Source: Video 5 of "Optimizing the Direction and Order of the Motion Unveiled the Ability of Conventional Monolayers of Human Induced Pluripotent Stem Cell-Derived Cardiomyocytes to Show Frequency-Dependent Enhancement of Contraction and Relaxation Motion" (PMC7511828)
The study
The authors grow dense monolayer sheets of human induced pluripotent stem cell-derived cardiomyocytes (iCell Cardiomyocytes 2) on a fibronectin-coated 64-microelectrode array. They record field potentials and cell motion together, and test how the electrical pacing site and oxygen supply affect the motion of the sheet.

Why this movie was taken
It shows a sheet paced through a pair of neighbouring electrodes near the "maximum relaxation region" (MRR), the area chosen from the sheet's spontaneous beating. A companion movie shows pacing away from it (Edge). Single panel, phase contrast, no fluorescent marker and no heat map; the regular dark squares are the electrode array. The field is about 1,365 × 1,365 µm. Images were acquired at 150 frames per second at 37°C; playback speed is not stated and no clock is printed. Pacing at 1 Hz under 95% O2 + 5% CO2 is likely, from the related figures, but is not stated for this file. The pacing electrodes are not marked in the frames.

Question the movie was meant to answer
When the sheet is paced at this site, where and in which directions do the cells move during each beat?

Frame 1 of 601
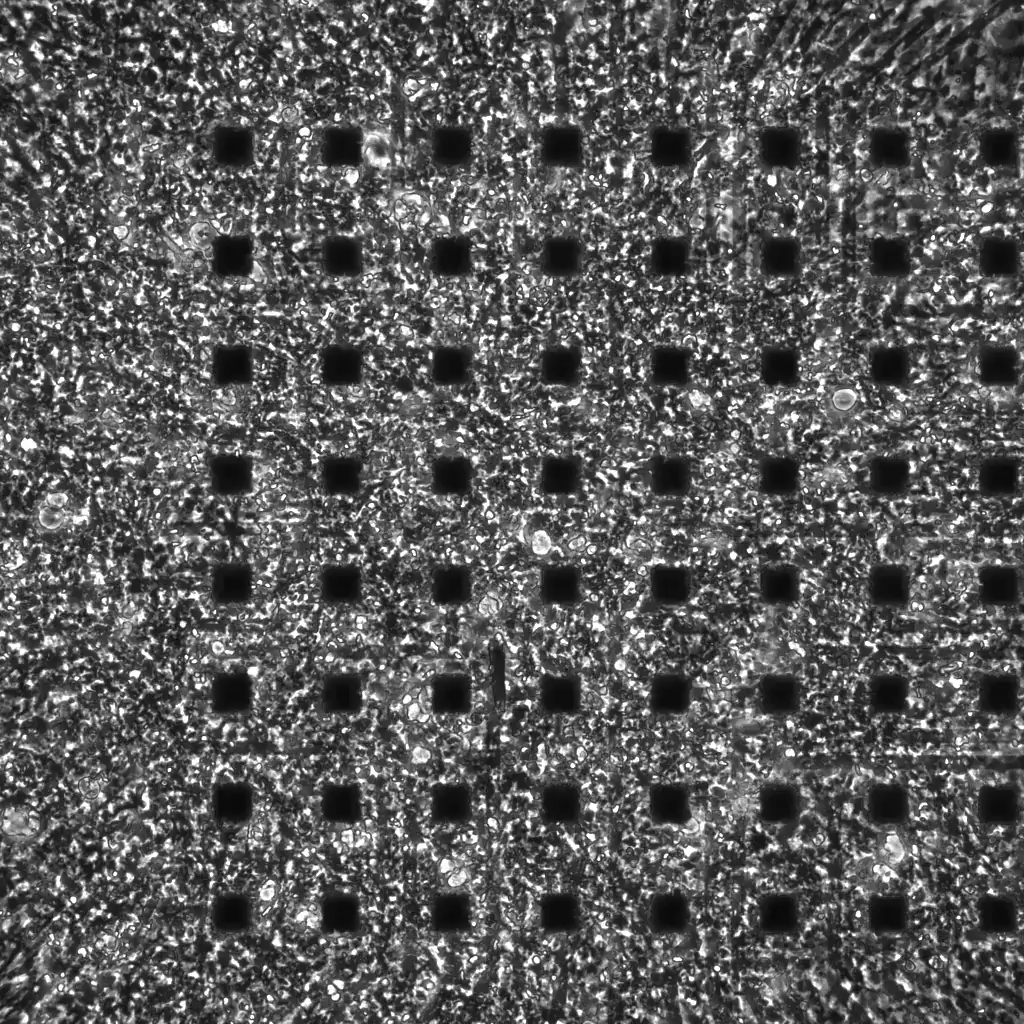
The system is a confluent sheet of human iPSC-derived cardiomyocytes, held to a fibronectin-coated array by adhesions and probably joined to one another by cadherin junctions and gap junctions. The tissue covers the field without an obvious gap, running between the 64 opaque electrodes; the rounded, phase-bright bodies scattered over it are probably dead or loosely attached cells.

In cardiomyocytes generally, a pacing pulse depolarizes nearby membrane, sodium current fires an action potential, and gap junctions pass it from cell to cell. Calcium entering through L-type channels releases more from the sarcoplasmic reticulum, and myosin shortens the sarcomeres. Calcium removal then lets the cells relax. Because neighbours are mechanically coupled, a cell's displacement reflects a tug-of-war: early-activated or stronger regions can pull in tissue and stretch later or weaker ones, so a cell's movement need not indicate its own shortening.

The experiment asks how pacing near the maximum relaxation region shapes this pattern of pull and recoil. Without a fluorescent marker, displacement of the cells' phase-contrast texture against the fixed electrodes must report it; voltage and calcium remain unseen. The sheet looks intact, but one frame cannot establish whether it is resting or mid-beat, so this is a positional reference, not a proven diastolic state.

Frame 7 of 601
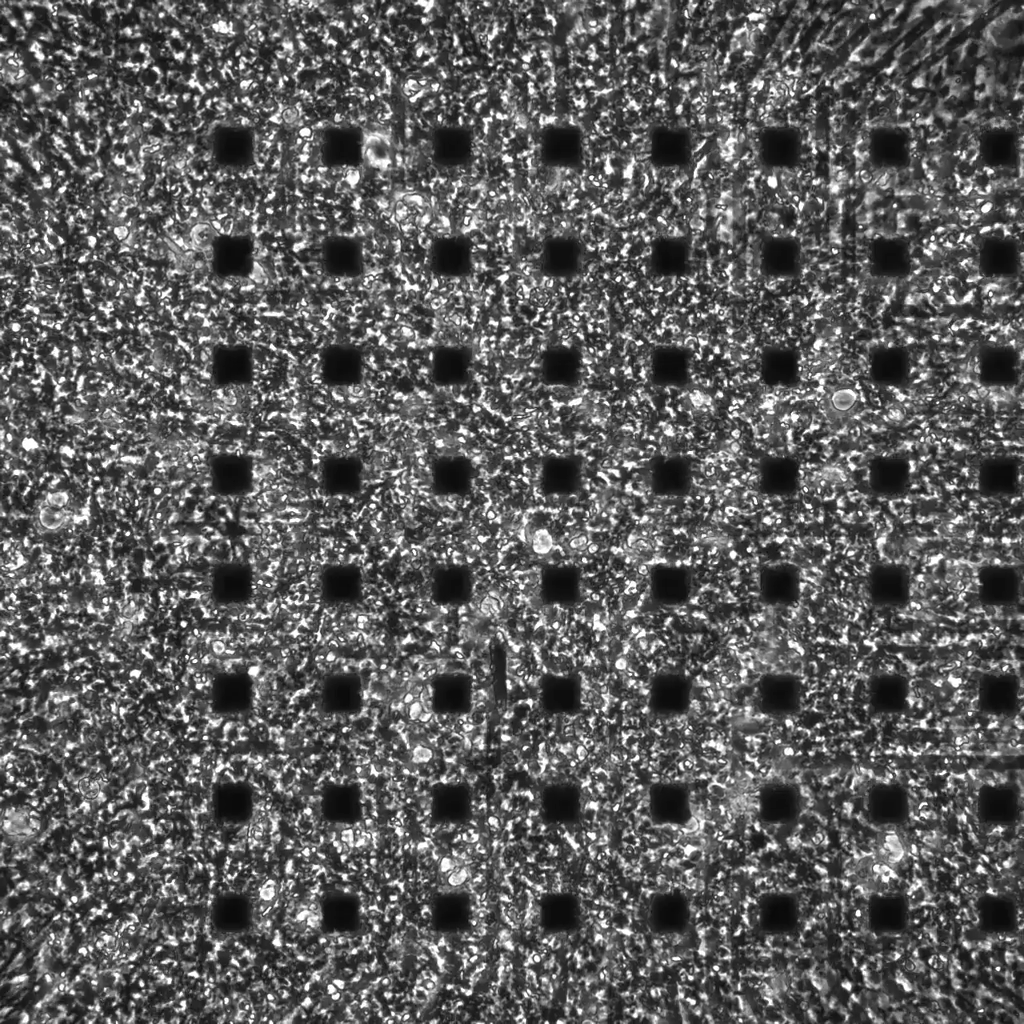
The sheet is contracting. Within six frames nearly all of it gathers inward, with a median movement of 1.2 µm and more than 2 µm in places, while the electrodes stay fixed. The bright body at the array's centre moves about 2.2 µm away from the wide array-free margin, the left-margin bodies about 1.4 µm toward the array, tissue on the far side about 2.4 µm back toward the middle, and upper-array cells about 1.7 µm downward. These paths meet near the sixth electrode column from the array-free margin, in the upper half of the array, where the tissue is compressed most.

Opposite movements toward one region cannot be drift of the dish; they mean that cells there are shortening and hauling in their neighbours. Calcium released after an action potential has probably engaged cross-bridges across the whole sheet. In other hiPSC-cardiomyocyte monolayers conduction was about 9 cm/s at 1 Hz (PMC7844414), which would cross this field in about 15 ms, so most cells were probably activated almost together. The meeting point may reflect early activation near the pacing electrodes, or simply stronger cells; the electrodes in use are not marked.

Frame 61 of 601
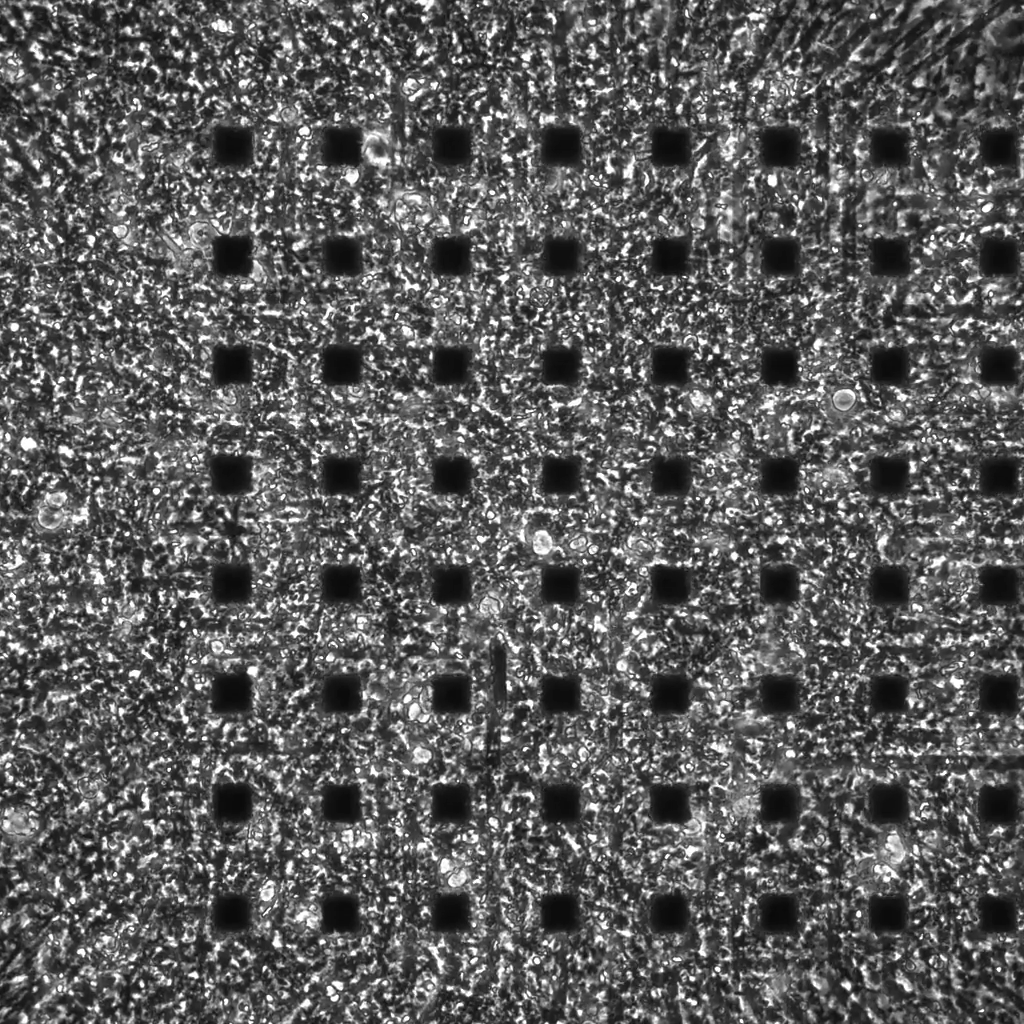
The sheet completes most of a beat. Inward displacement peaks near frame 13, at a median of 1.5 µm and about 3 µm in the most mobile tissue, and stays high to about frame 31. During this plateau the central cells reverse: having first moved away from the array-free margin, they are dragged about 3 µm back toward it, and the point on which the tissue converges shifts from the sixth electrode column to near the second. Total shortening hardly changes, so this is a redistribution of force. Cells on the array-free side are probably still pulling while those that led begin to yield.

The sheet then relaxes until about frame 49. It does not simply stop: by frame 61 central and lower tissue has swung past its starting place by about 1–1.6 µm, away from the array-free margin, and left-margin bodies lie 0.7 µm outside theirs.

Inertia is negligible for adherent cells, so uneven relaxation is the likely cause, with some cells still pulling while others lengthen. HiPSC-cardiomyocyte sheets on rigid surfaces show similar multiphasic motion despite uniform action potentials, which modelling attributes to unequal force between coupled cells (PMC9299844).

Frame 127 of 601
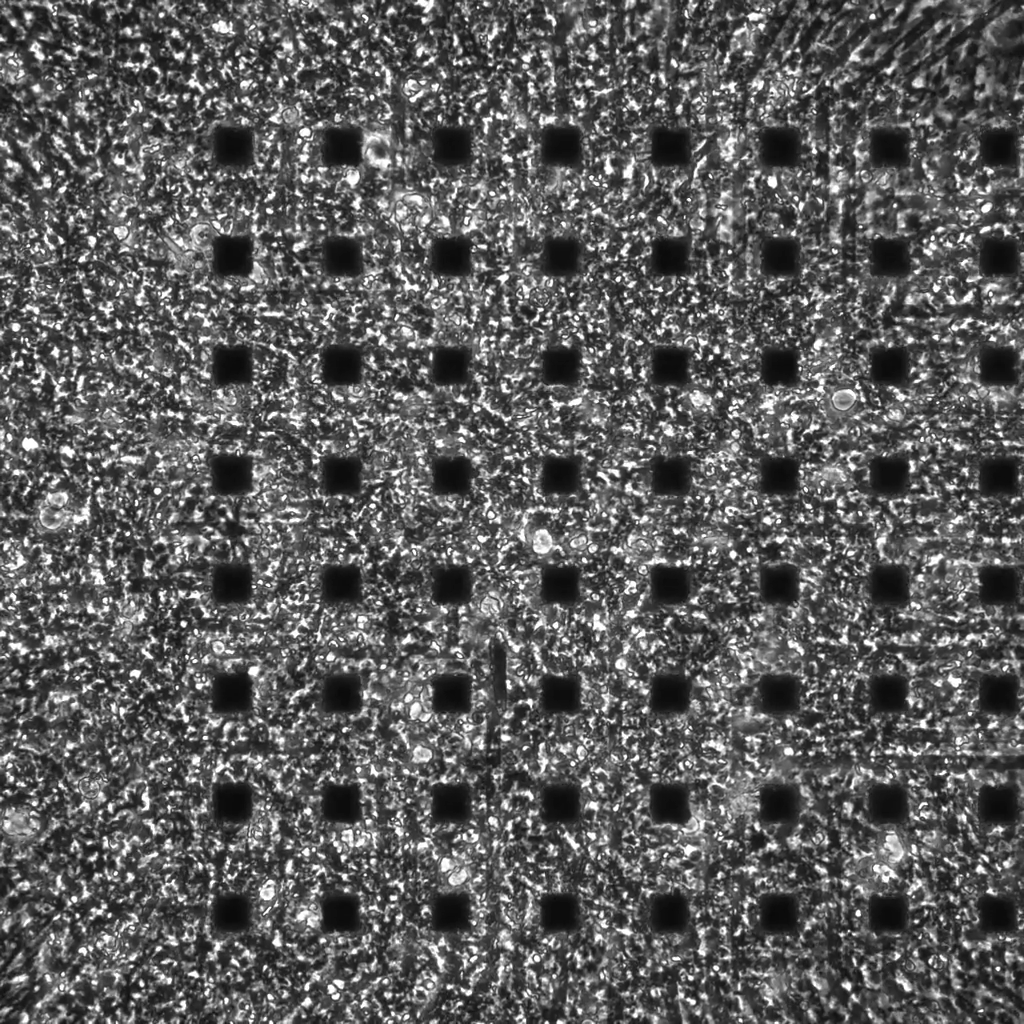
The sheet finishes relaxing, rests, and starts a second beat. From frame 61 the central and lower tissue gives up its outward swing, and by about frame 85 the cells are within 0.1 µm of where they began. They hold there to about frame 121, most simply diastole: calcium removed, probably by SERCA and sodium–calcium exchange, few cross-bridges cycling, and resting tension balanced by adhesions.

Just after frame 121 the whole sheet gathers inward again. By frame 127 the median movement is 1.2 µm, toward the same region near the sixth electrode column. The centre moves away from the array-free margin, left-margin bodies are pulled about 1.4 µm toward the array, and far-side and upper-array cells move in against them, as in the first beat.

The onsets are 120 frames apart. That would be 1 s if pacing is at the likely 1 Hz, or 0.8 s if the file keeps every acquired frame, so the interval gives the rate only in frames. The return to the same rest position shows elastic recovery, with no slip on the fibronectin.

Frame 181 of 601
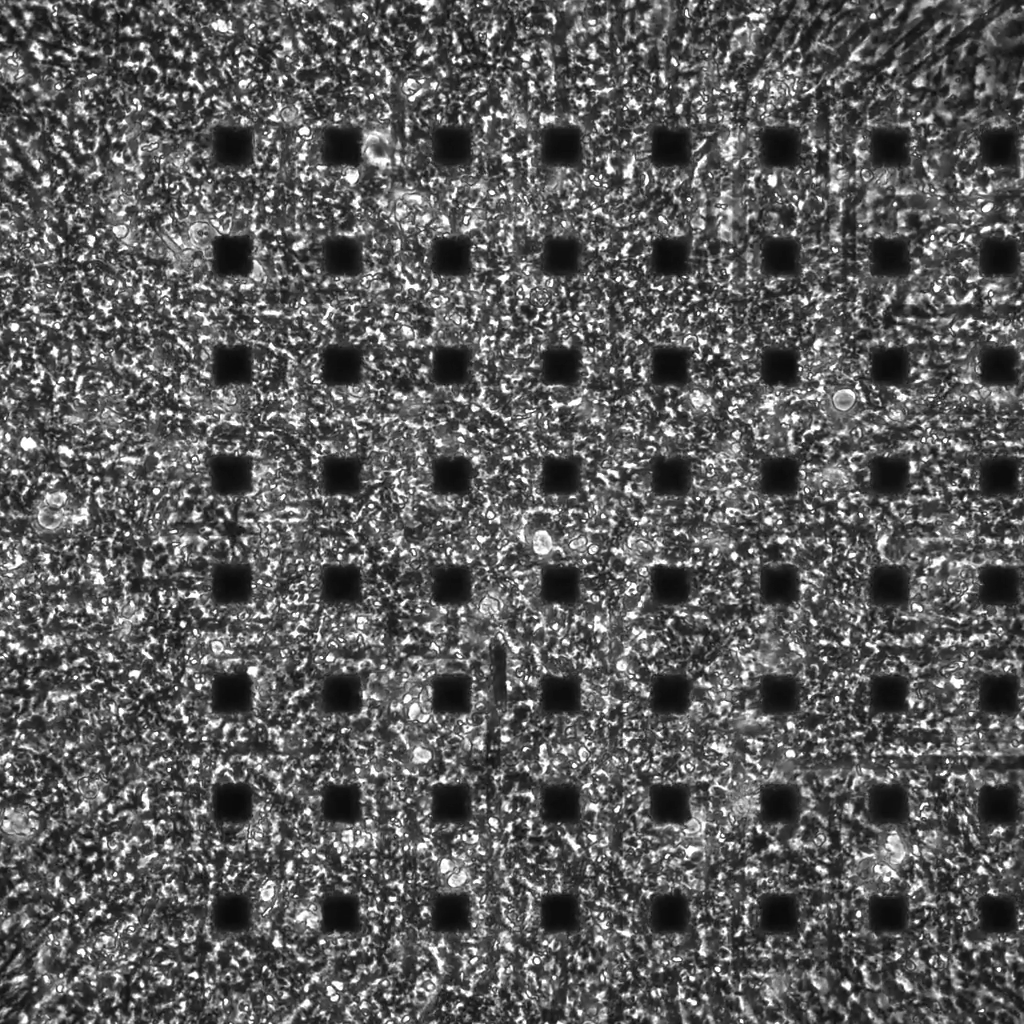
The second beat runs through contraction and most of relaxation. Inward displacement peaks near frame 137 at a median of 1.5 µm. Far-side cells move most, about 3.4 µm, and upper-array cells are drawn about 2.7 µm toward the middle. Central cells again move first away from the array-free margin and are then dragged about 3 µm back toward it by frame 151, as convergence passes from near the sixth electrode column to near the second.

Relaxation follows in two steps. Recoil is fastest in the central and lower-central tissue around frames 167–173, reaching about 0.3 µm per frame against about 0.5 during the upstroke; slower calcium removal and cross-bridge detachment would make relaxation the slower phase. This tissue overshoots, and at frame 181 it lies up to about 2.5 µm beyond rest on the side away from the array-free margin, with left-margin bodies 0.7 µm outside theirs. The sheet is therefore not yet in diastole.

The sequence repeats the first beat to about 0.1 µm. The changing direction is thus a fixed property of how these coupled cells share load, not a chance wobble.

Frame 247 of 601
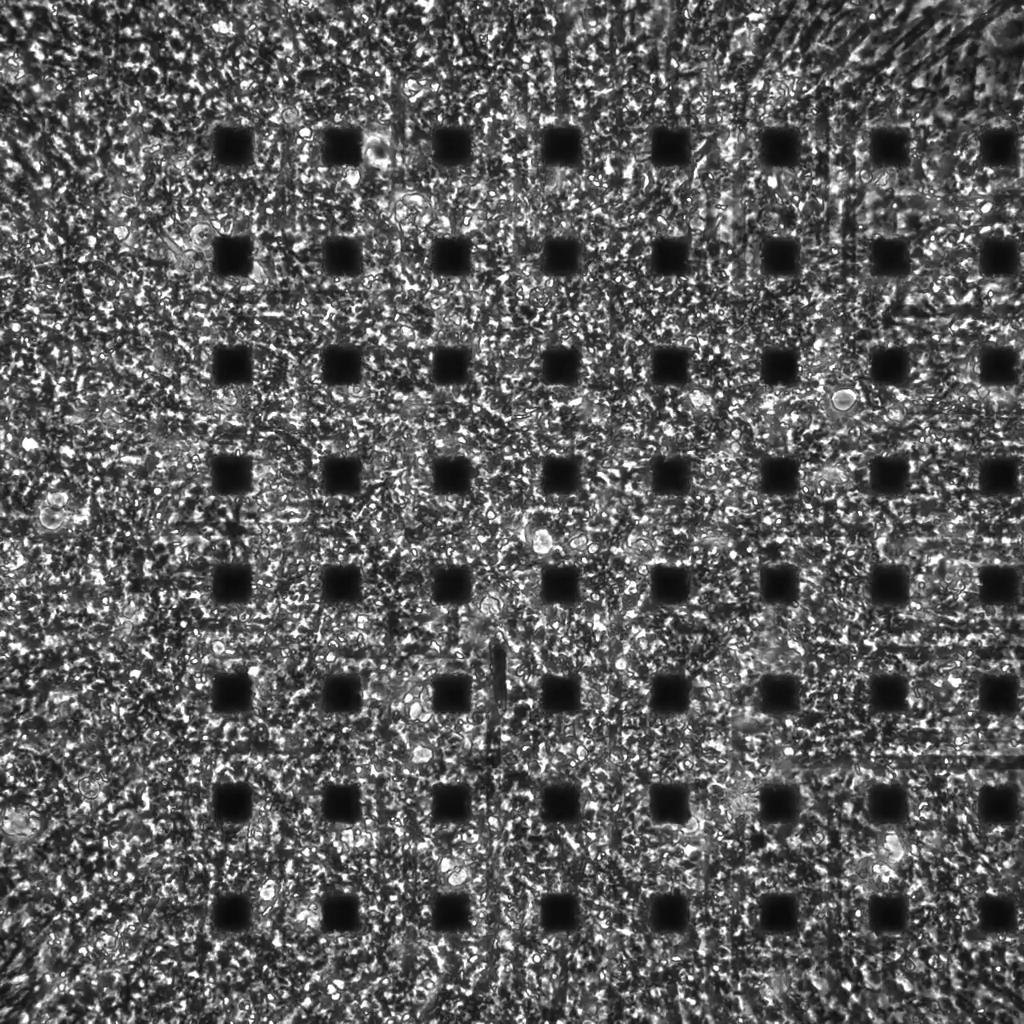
The sheet settles into diastole and then begins a third beat. The outward swing of the central and lower tissue is released soon after frame 183, the left-margin bodies return inward to their places, and by about frame 201 the cells are back within 0.1 µm of rest. They stay there to about frame 239, about a third of the cycle, with no creep or local twitch. Recoil is therefore complete before the next activation, although voltage and calcium remain unseen.

From about frame 241 the sheet gathers inward again. At frame 247 it is still shortening, with a median displacement of 1.1 µm. The centre has moved about 1.8 µm away from the array-free margin, left-margin bodies about 1.2 µm toward the array, and far-side cells about 2.6 µm to meet them near the sixth electrode column.

This onset again comes 120 frames after the last, the regularity expected of tissue captured by a pacing stimulus. The left-margin bodies probably ride on cells that are hauled toward the array; since tissue comes in from every side, their movement fits a shared inward pull better than independent local shortening.

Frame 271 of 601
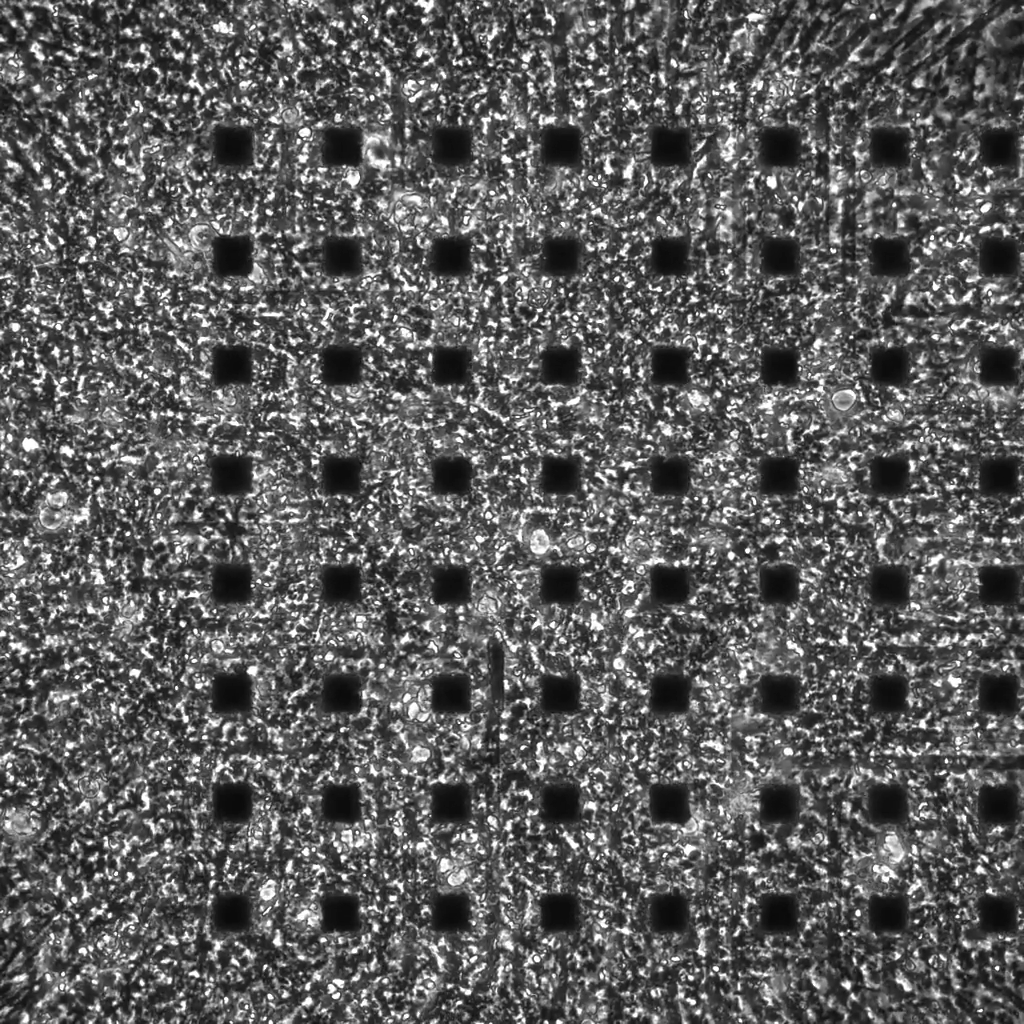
The contracted sheet redistributes its load. Shortening finishes by about frame 255, at a median displacement of 1.5 µm, and is still 1.4 µm at frame 271, so contraction is being held. Within it the bright body at the array's centre, the round cells below it and the dark streak slide about 2.5–3 µm toward the array-free margin. Their earlier movement in the opposite direction is reversed and carried past rest. Upper-array cells meanwhile move another 1.2 µm toward the middle, and far-side cells stay strongly drawn in.

The slide is therefore neither the start of a beat nor simple recoil. The region of strongest compression moves from near the sixth electrode column to near the second, which means that tissue on the array-free side is still shortening and winning the tug-of-war while cells nearer the sixth column give back length. Probably these groups differ in the strength or duration of force, although voltage and calcium, which could show whether activation also differs, are unseen.

Net displacement alone would have missed this: the sheet as a whole is nearly steady while its central cells cover their largest distance.

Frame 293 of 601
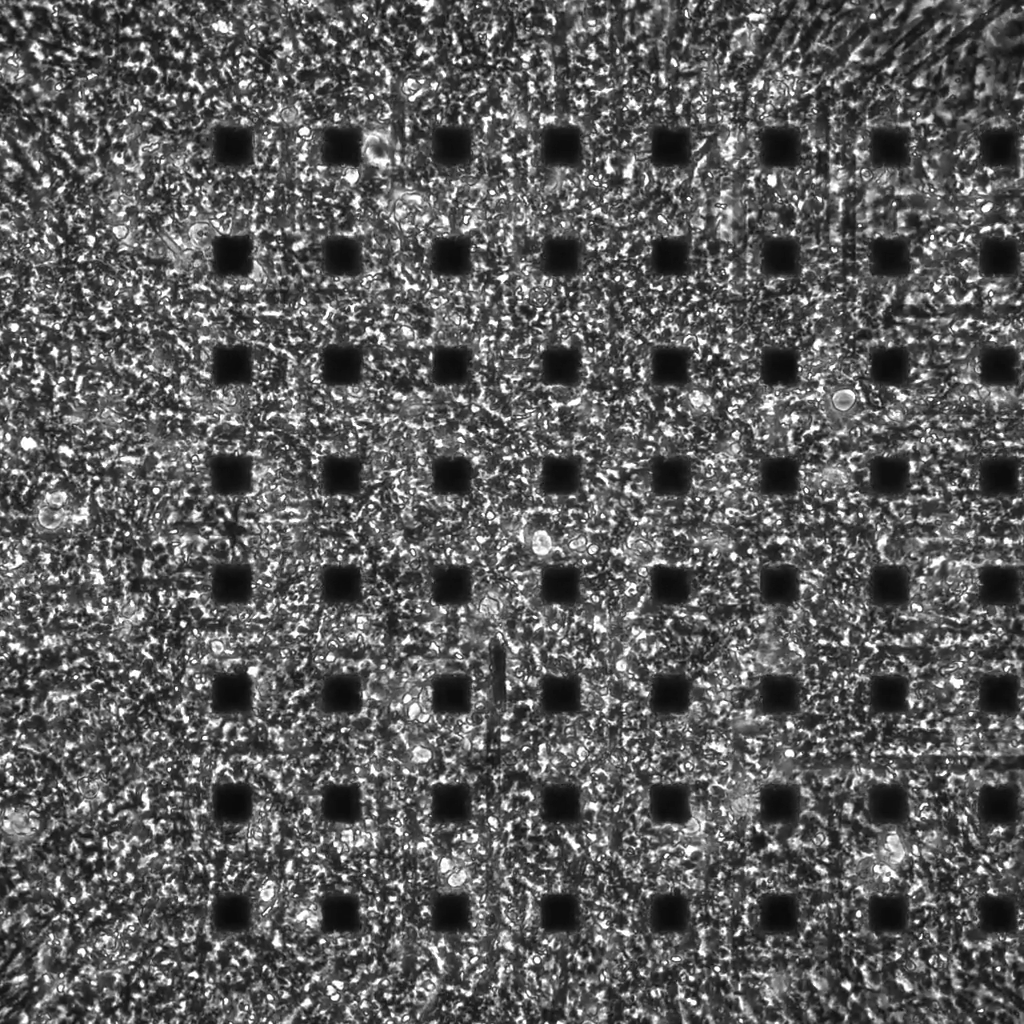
The sheet is relaxing. Median displacement falls from 1.4 to 0.6 µm as cells on all sides move back outward: the bright body at the array's centre and its neighbours return 2–3 µm away from the array-free margin, upper-array cells about 2 µm upward, far-side cells about 2.5 µm, and the left-margin bodies about 1.3 µm away from the array. Recoil is fastest in the central and lower-central tissue. Calcium removal and cross-bridge detachment probably let stretched adhesions, cytoskeleton and titin pull the cells out again.

Relaxation is not uniform. By frame 293 the centre has already passed its rest position by about 0.9 µm, and left-margin bodies lie slightly outside theirs, while parts of the lower and upper array are not yet home. Cells that lengthen early can be stretched by those still shortened, so a patch can move beyond its diastolic place without contracting itself.

The central slide during frames 247–271 was part of the held contraction, so its reversal here marks the sheet's release; the beat itself began near frame 241, about 50 frames ago.

